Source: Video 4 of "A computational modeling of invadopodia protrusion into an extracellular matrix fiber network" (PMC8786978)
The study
The authors build a 3D computer model of a cancer cell pushing invadopodia (actin-rich membrane protrusions) into a network of matrix fibres, and compare it with live imaging of human MDA-MB-231 breast carcinoma cells in collagen.

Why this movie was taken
It is one of the experimental tests of the model. GFP-expressing cells (green) are embedded in a 3D collagen type I matrix (white) in a microfluidic device and treated with a blocking antibody against MT1-MMP, a matrix-degrading enzyme. A separate movie shows control cells. The paper calls the elongated protrusions that these cells send into the collagen invadopodia. Single panel, confocal time-lapse shown as a 3D volume in a white outline box. The clock at lower left runs from 0 to about 1 h 16 min, with about 31 distinct frames (roughly 2.5 min apart if evenly spaced). Scale bar 30 µm. The yellow-to-white bar at lower right is not explained.

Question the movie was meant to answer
With MT1-MMP blocked, what do the cells and their protrusions do over time in the collagen, and how much do the protrusion tips move?

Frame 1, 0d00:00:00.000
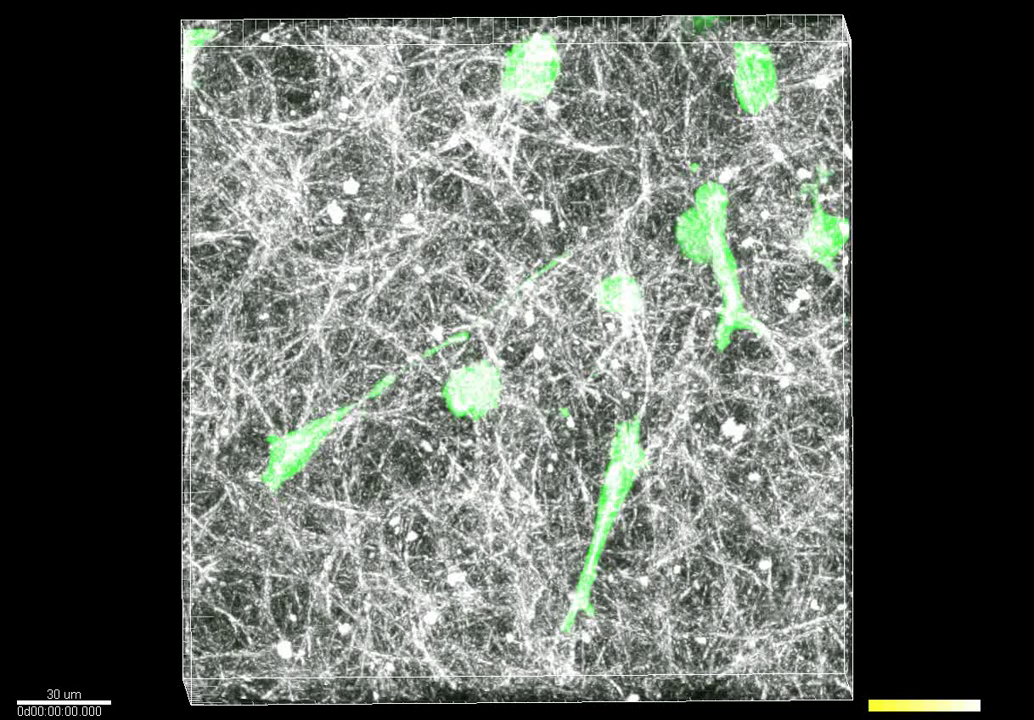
These MDA-MB-231 breast carcinoma cells sit in a mesh of collagen I fibres whose gaps are mostly narrower than a cell body. In work on such cells, actin polymerisation pushes a protrusion forward, integrins grip the fibres, myosin pulls on them, and MT1-MMP at the membrane cuts collagen that blocks the way. With MT1-MMP blocked by antibody, the experiment asks how far tips can still advance using force and existing gaps alone. GFP fills the cells, so it reports cell shape rather than actin or protease activity.

At time zero the population is mixed. Several cells are rounded, roughly 13–20 µm across, with no obvious long process. Others are strongly polarised: one is a tapering spindle a little over 70 µm long with a small fork at its thin end, another ends in two branches, and a third extends a very thin, interrupted process, which probably drops below detection or passes behind fibres in places. These protrusions therefore already exist, and one frame cannot say whether they formed before the block took effect.

A dense collagen strand runs from the spindle's blunt end to the smallest rounded cell, which sits in a bright fibre node, and fibres continue beyond it to the bundle that the thin process follows. The branched tip also meets fibres that fan out ahead of it. This suggests that cells have pulled and aligned fibres, although they may instead have followed pre-existing bundles.

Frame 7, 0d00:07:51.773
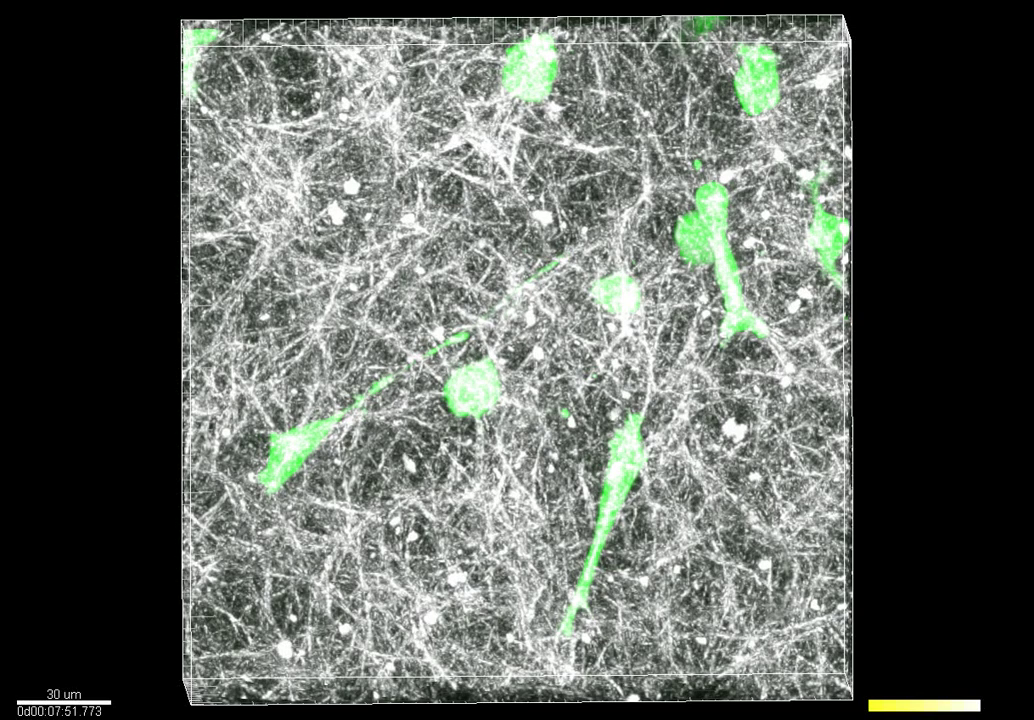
With MT1-MMP blocked, the cells still remodel their ends within eight minutes but hardly move their bodies. In the branched cell, one branch thins and shortens by roughly 2 µm while its partner broadens, fills with GFP-labelled cytoplasm and gains about 2 µm. The spindle gradually loses the short side spur of its fork, leaving a single thin tip that advances only about 1–2 µm. Its blunt end narrows into a point toward the collagen strand ahead. The small rounded cell also bulges slightly to one side, and a cell at the volume's edge draws out a tapered extension.

Paired gain and loss suggests that branches compete: actin assembly and adhesion probably favour one while contractility withdraws the other, though a branch tilting in depth could mimic part of this. None of these small moves obviously requires cutting collagen. The long thin process keeps its place, and fibres on opposite sides of the fibre node approach each other by no more than about 0.3 µm, so any pulling here moves the network very little.

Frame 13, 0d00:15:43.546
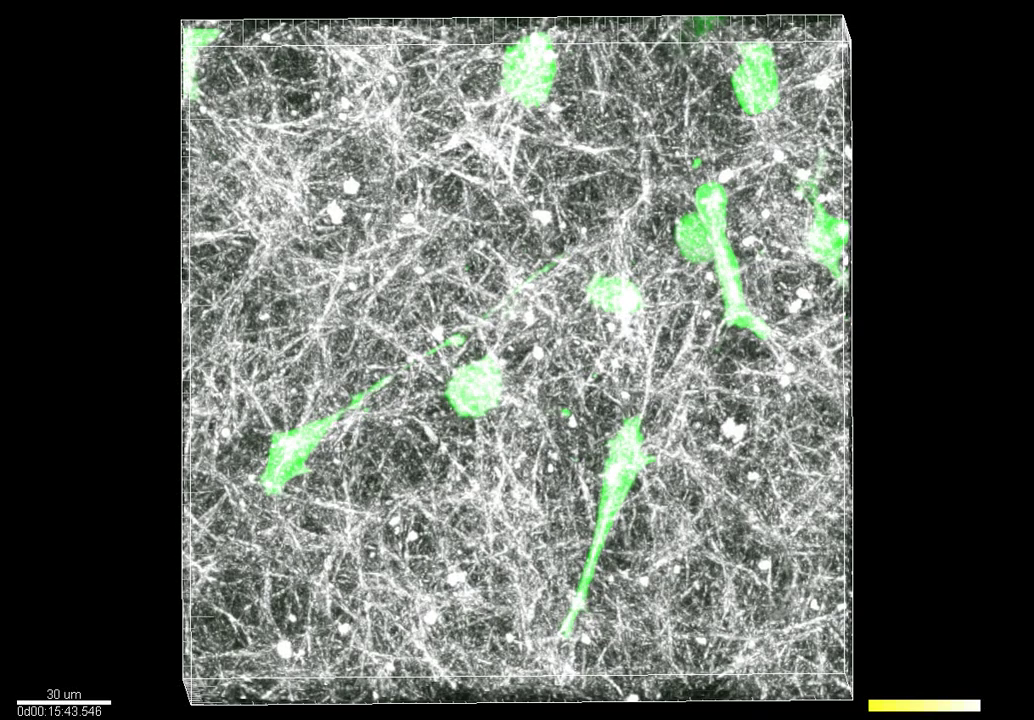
The branched cell resolves its competition in favour of one branch: the thinner branch is withdrawn into the shaft within about five minutes, a loss of roughly 4–5 µm, while its partner persists and its tip advances by a micrometre at most. The cell therefore becomes more polarised without gaining much ground. Local adhesion loss followed by actomyosin contraction probably drives the withdrawal, and cytoplasm may flow into the surviving branch.

The spindle starts probing from its broad end. It pushes a bump of about 2 µm from one flank and takes it back, then puts out a spur 2–3 µm long from the other flank, pointing into the neighbouring fibres, while its distant thin tip holds position. Such short, actin-driven probes can enter existing gaps, so they do not require MT1-MMP. The small rounded cell also extends its bulge sideways by a couple of micrometres.

The main collagen strands and their node stay put, suggesting that protrusive activity continues with MT1-MMP blocked but yields little net advance so far. Without the control, that cannot be attributed to the antibody.

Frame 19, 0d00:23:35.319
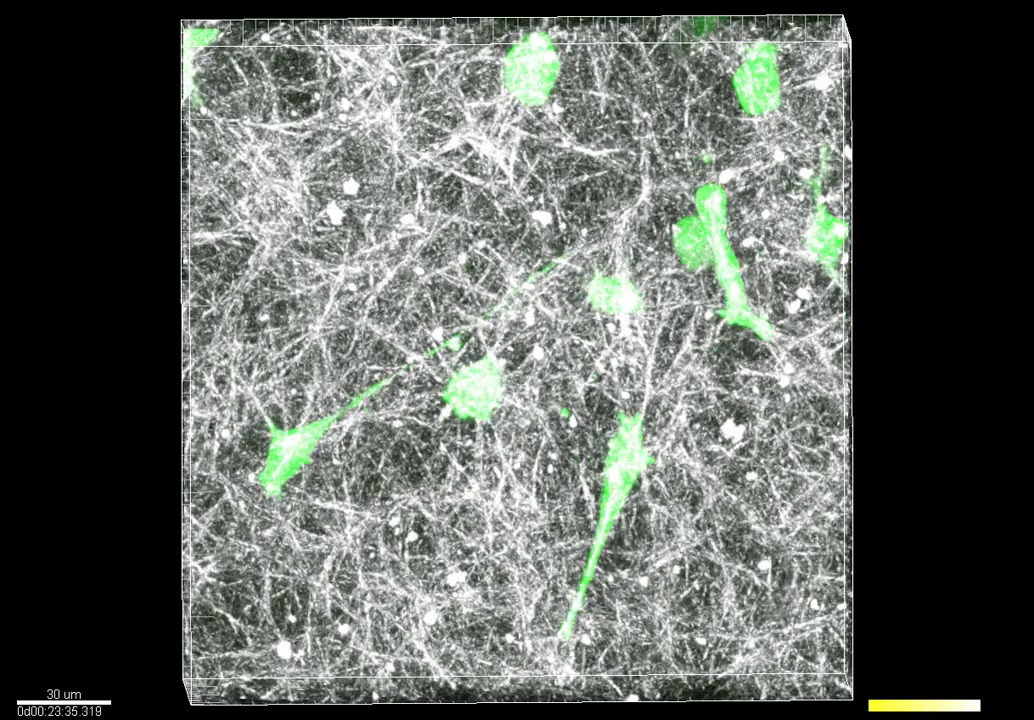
With MT1-MMP blocked, the cells keep starting short protrusions, but their established tips gain little ground. The branched cell sends out a new spur about 3 µm long from the fork, opposite the surviving branch. The earlier withdrawal was therefore not a final choice of direction, and the shaft end can still nucleate protrusions. The main branch also broadens, while its tip gains only about 1 µm.

The spindle's blunt end splits into two small points around a notch, one beside the collagen strand and one away from it, while its flank spur keeps its length. Its distant thin tip holds position. The cell with the long thin process grows a short spike from its broad body, making the body more angular; the spike appears to follow a neighbouring strand.

This turnover fits actin-driven probing of gaps and fibre surfaces, with unsupported probes probably retracted by contractility. The cell bodies and the fibre node barely shift, but collagen on the two sides of the node has moved closer by a further 0.2 µm or so, which fits cells beginning to pull the network in. Fibre grip may be anchoring these cells, although blocked proteolysis could also restrict their advance.

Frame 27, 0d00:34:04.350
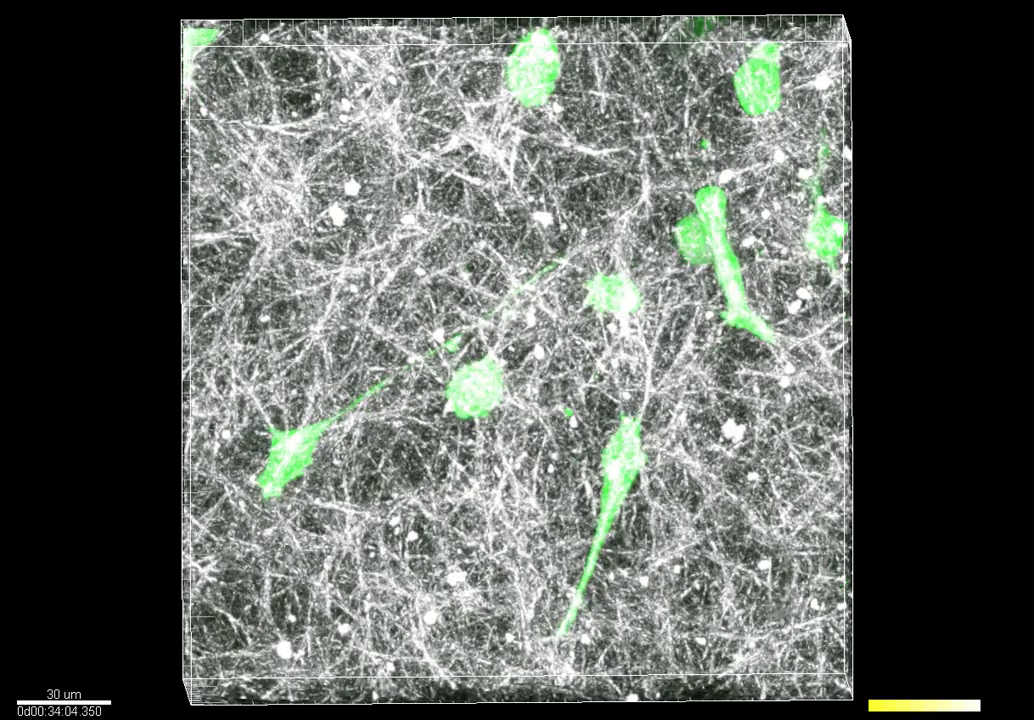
With MT1-MMP blocked, the cells mostly take back their side probes, while their main tips gain only a micrometre or two in ten minutes. The branched cell withdraws the spur opposite its surviving branch to a blunt corner, and that branch narrows to a sharper point about 1–2 µm farther out. The spindle's flank spur lasts until about 29 minutes and then collapses to a nub within one time step. Its blunt end keeps both small points, one beside the collagen strand and one away from it. Its distant thin tip shifts about 2 µm, mostly sideways, so little of that is advance.

Probing moves to other cells: the small rounded cell grows several short spikes on one flank, and the cell with the long thin process pushes the opposite end of its body out by 1–2 µm. The cell at the volume's edge draws its earlier tapered extension back to a stub. The spikes probably reflect actin assembly into existing gaps, and the losses fit contraction outpacing weak adhesion.

The fibre node and most cell bodies barely move, yet collagen on opposite sides of the node is now about 0.8 µm closer than at the start. Protrusion and retraction nearly balance while the network is slowly drawn together, probably by cell contractility. Blocked proteolysis could explain the small advance, but so could firm anchorage or slow baseline migration.

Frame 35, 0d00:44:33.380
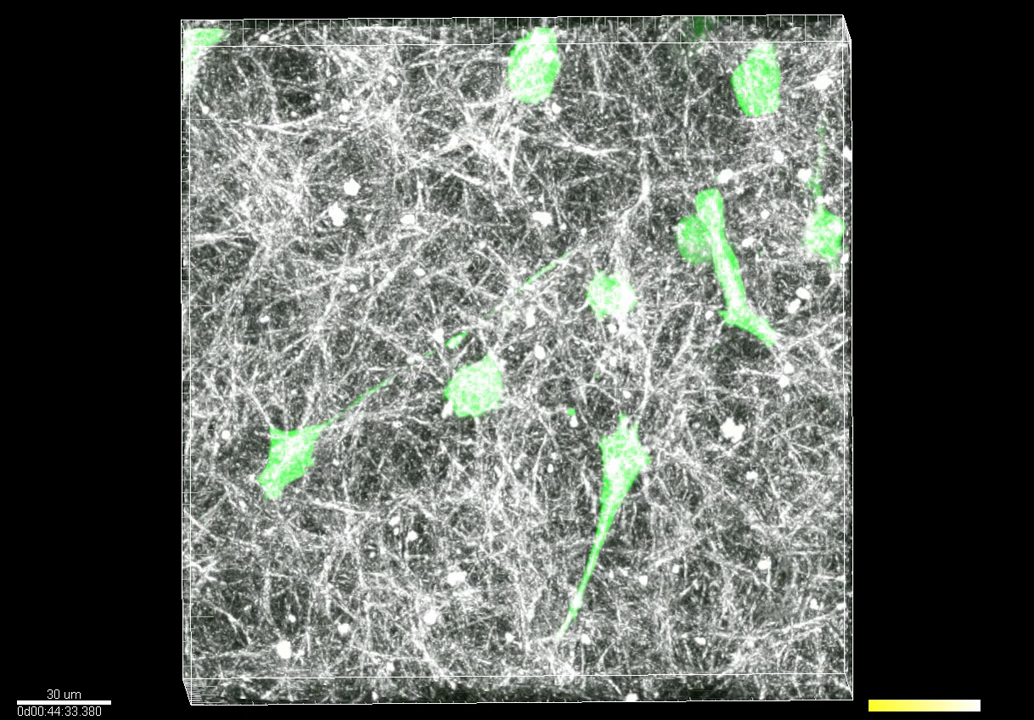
With MT1-MMP blocked, the cells mostly draw in over these ten minutes. The small rounded cell loses most of its flank spikes and becomes rounder, mainly in the second half, and the edge opposite those spikes moves in by about 1–2 µm, so the cell shifts slightly toward the flank it had been probing. In the cell with the long thin process, the tapered base narrows and breaks into fragments while the body stays put. Contractility may be drawing cytoplasm back, although the picture sharpens abruptly at about 42 minutes, so changes in faint GFP across that moment are uncertain.

The spindle broadens its front into angular shoulders. Its point beside the collagen strand draws back about 2 µm, leaving the other point as the leading one, which suggests that the cell is loosening its hold near the strand. Its distant process thins near a tip that holds position. The branched cell's leading tip gains about half a micrometre and its opposite end draws in by about 1 µm, hinting at slight whole-cell creep.

The node holds, and the surrounding collagen closes in by only another 0.1 µm or so.

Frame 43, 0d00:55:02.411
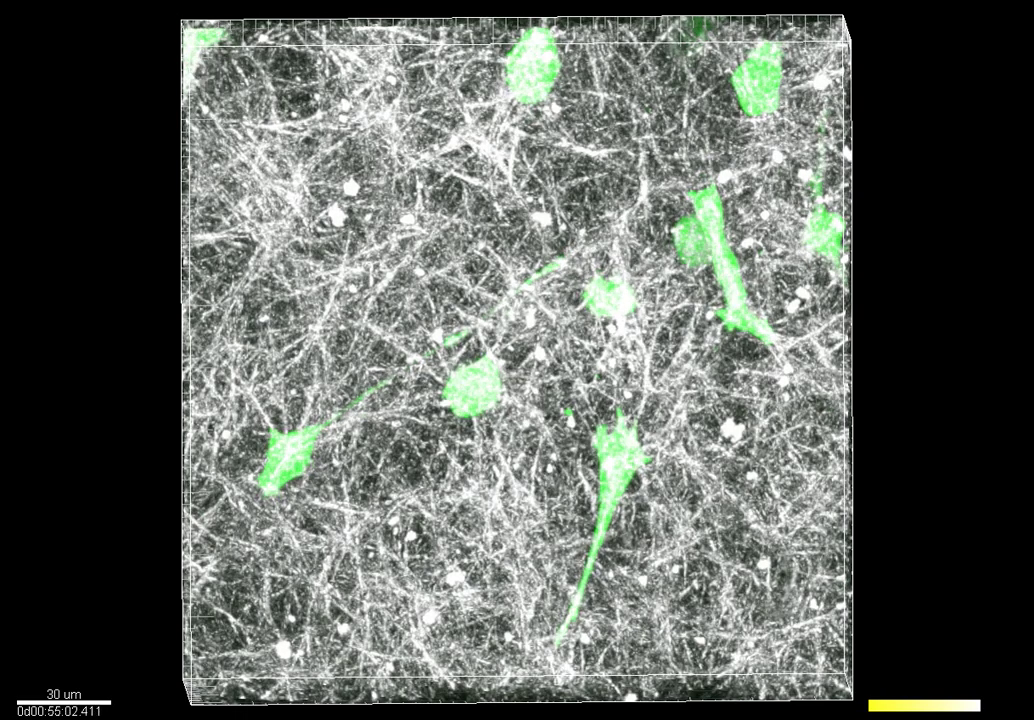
With MT1-MMP blocked, the cells put out a new round of protrusions. The spindle's front becomes a crown: one shoulder shoots up about 4 µm by 47 minutes, drops back in the next time step, and then rises again as a broad lobe. The point away from the collagen strand meanwhile sharpens into a thin spike and gains about 1.5–2 µm, and a short spike returns on the flank. Actin assembly is probably spread over several competing sites. The clearest advance is at the other end, where the spindle's thin process extends about 3 µm, mostly between 47 and 50 minutes.

The branched cell's formerly rounded end flares into two corners 1–2 µm long, perhaps where adhesions hold the edge while membrane between them stays back. At its other end, the side spur regrows by about 2 µm while the main tip stalls. The small rounded cell flattens and sends short points sideways.

In the long thin process, a distal segment thickens while the base stays fragmented, which makes uniform GFP dimming less likely and suggests cytoplasm redistributing along it. Fibres on either side of the node are now about 1.2 µm closer than at the start, so the cells probably keep tightening the network as they probe.

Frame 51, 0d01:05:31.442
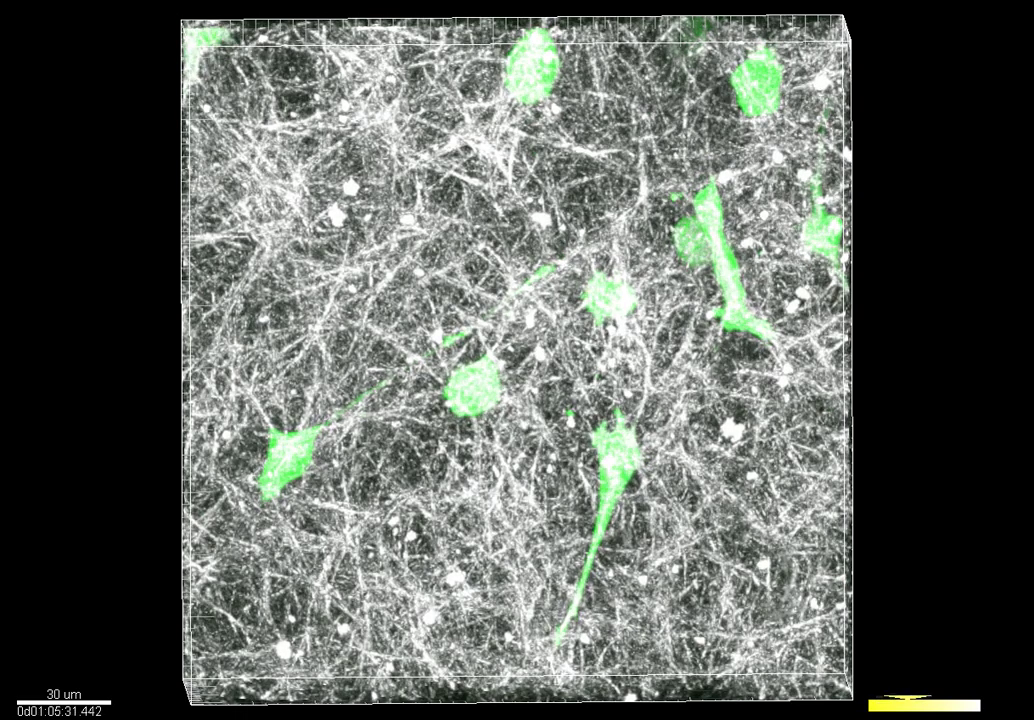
With MT1-MMP blocked, the cells again withdraw much of what they had just put out. The cell with the long thin process pulls the GFP-filled part of its far end back about 4 µm, most of it between about three and five minutes into the interval, while its body advances about 2 µm at the opposite side. A faint GFP trace stays at the old tip position, so cytoplasm may be flowing back along a process whose tip is still attached, rather than the whole tip letting go.

The spindle loses its side spike by about five minutes and its front fills in, but its central spike survives without advancing, and its thin tip pauses. A rounded cell near the volume's edge also retracts a corner, while the small central cell puts out new short spikes.

The branched cell's two-cornered end sharpens into one point, gaining about 2 µm. The lost corner gives way to a GFP-filled speck a few micrometres outside the cell, perhaps a swollen tip on an undetectably thin process, or a shed fragment. Its main tip slips back slightly, which weakens my earlier hint of whole-cell creep. Collagen keeps closing in around the node, by about 0.3 µm more, which fits continued pulling while protrusions shrink.

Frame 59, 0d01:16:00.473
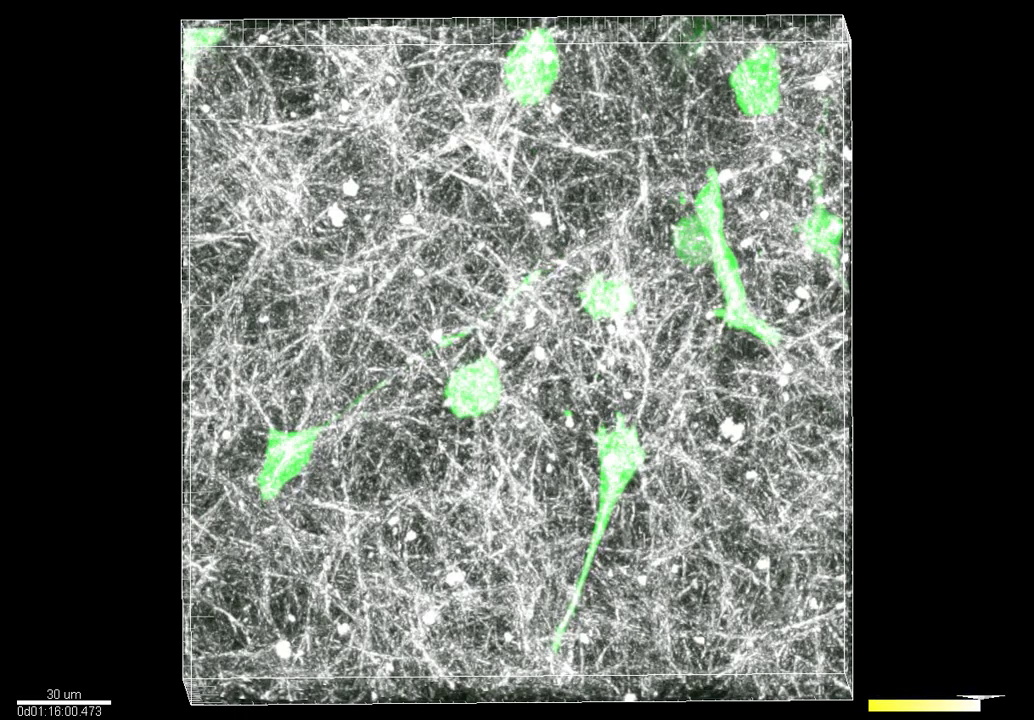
With MT1-MMP blocked, the branched cell ends the movie by stretching at both ends. Its newly pointed end narrows into a finger and gains about 3 µm, while its main branch slims and regains about 2 µm, reversing the earlier slip. With both ends advancing, this looks like elongation rather than whole-cell creep. The detached-looking speck joins a spur from the cell after about five minutes, then separates and fades. This favours a swollen tip on a very thin process over a shed fragment.

Elsewhere, turnover continues. The spindle's thin tip gains about another 2 µm, while its front re-forms a shoulder spike and its central spike slips back slightly, so growth again favours the thin end. The GFP-filled end of the long thin process recedes another 4 µm and thins, but a faint trace still marks the old tip, consistent with cytoplasm draining from a process that may remain attached. The small central cell extends and takes back a side point.

The fibre node holds, but collagen on opposite sides of it is about 1.4 µm closer than at the start. Over 76 minutes most cells probe and probably pull without travelling far. Actin-driven protrusion therefore continues under the block, but whether blocked collagen cutting limits tip advance needs the control movie.

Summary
MDA-MB-231 cells invade collagen by combining actin-driven protrusion, integrin grip, myosin contraction and, normally, collagen cutting by MT1-MMP. Here, with MT1-MMP antibody-blocked, cells keep making and withdrawing protrusions without travelling far.

By 15:43 the branched cell has lost one of its two branches. Between 23 and 34 min, spurs arise and are largely withdrawn. Cells mostly draw in by 44 min, and at 55 min a new round makes the spindle's broad end crown-like. From about 60 min the GFP-filled far end of the long process recedes, and by 76 min the branched cell has stretched at both ends.

The spindle's thin tip moves about 7 µm outward, mostly in two steps (47–55 and 66–76 min), while its broad front gains only about 2 µm. Most rounded cells stay put, although the small central one shifts about 4 µm sideways. The fibre node at this cell barely moves, but collagen on opposite sides closes in by about 1.4 µm. Opposed motion rules out simple drift. Such cells are known to contract collagen around them (PMC3316584), so the cells are probably pulling here too.

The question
Most cells stay in place while their surfaces remain active: spurs of a few micrometres appear and retract over minutes (15:43, 34:04, 55:02). Established tips move slowly. Over 76 min the spindle's thin tip gains about 7 µm and the branched cell's main tip about 6 µm. That cell's opposite end first draws in about 2 µm, then ends about 4 µm out. The bright part of the long process loses about 8 µm at its far end after 55 min, though a faint trace remains at the old tip.

In the control movie, over about 71 min, two well-defined tips advance roughly 19 and 24 µm, another about 10 µm, and one process collapses by about 30 µm and then regrows most of that. The difference fits slower, smaller tip movement under the block. It is one field each, with few cells, projected distances and different cell density, so it does not prove that MT1-MMP is the cause or show how completely it was blocked.

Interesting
1. The spindle lengthens from its thin end in steps while its probing front nearly stalls (0 and 76 min). The thin process may be a growing protrusion using existing gaps, or a tail stretched by the body. I am fairly sure of the lengthening, but not of its cause. Imaging F-actin and microtubules, with drugs against each, would help.

2. The spindle's leading point changes: the tip beside the collagen strand retreats 2–3 µm from about 42 min, and a second point about 5 µm to the side takes over. The cell may have loosened its grip on that strand even as the wider network tightened. I am sure of the switch and fairly sure of the convergence, but not of which cells pull. Labelled paxillin, fibre tracking, myosin inhibition and laser cutting of the strand would test this.

3. The long process follows a collagen bundle as separate GFP segments, which thicken and thin while the base stays faint and the far tip leaves a dim trace. It may be one attached, beaded process with moving cytoplasm, or a withdrawing process leaving pieces behind. I am moderately sure of the redistribution, but not of continuity. A membrane label and photobleaching one segment would test this.

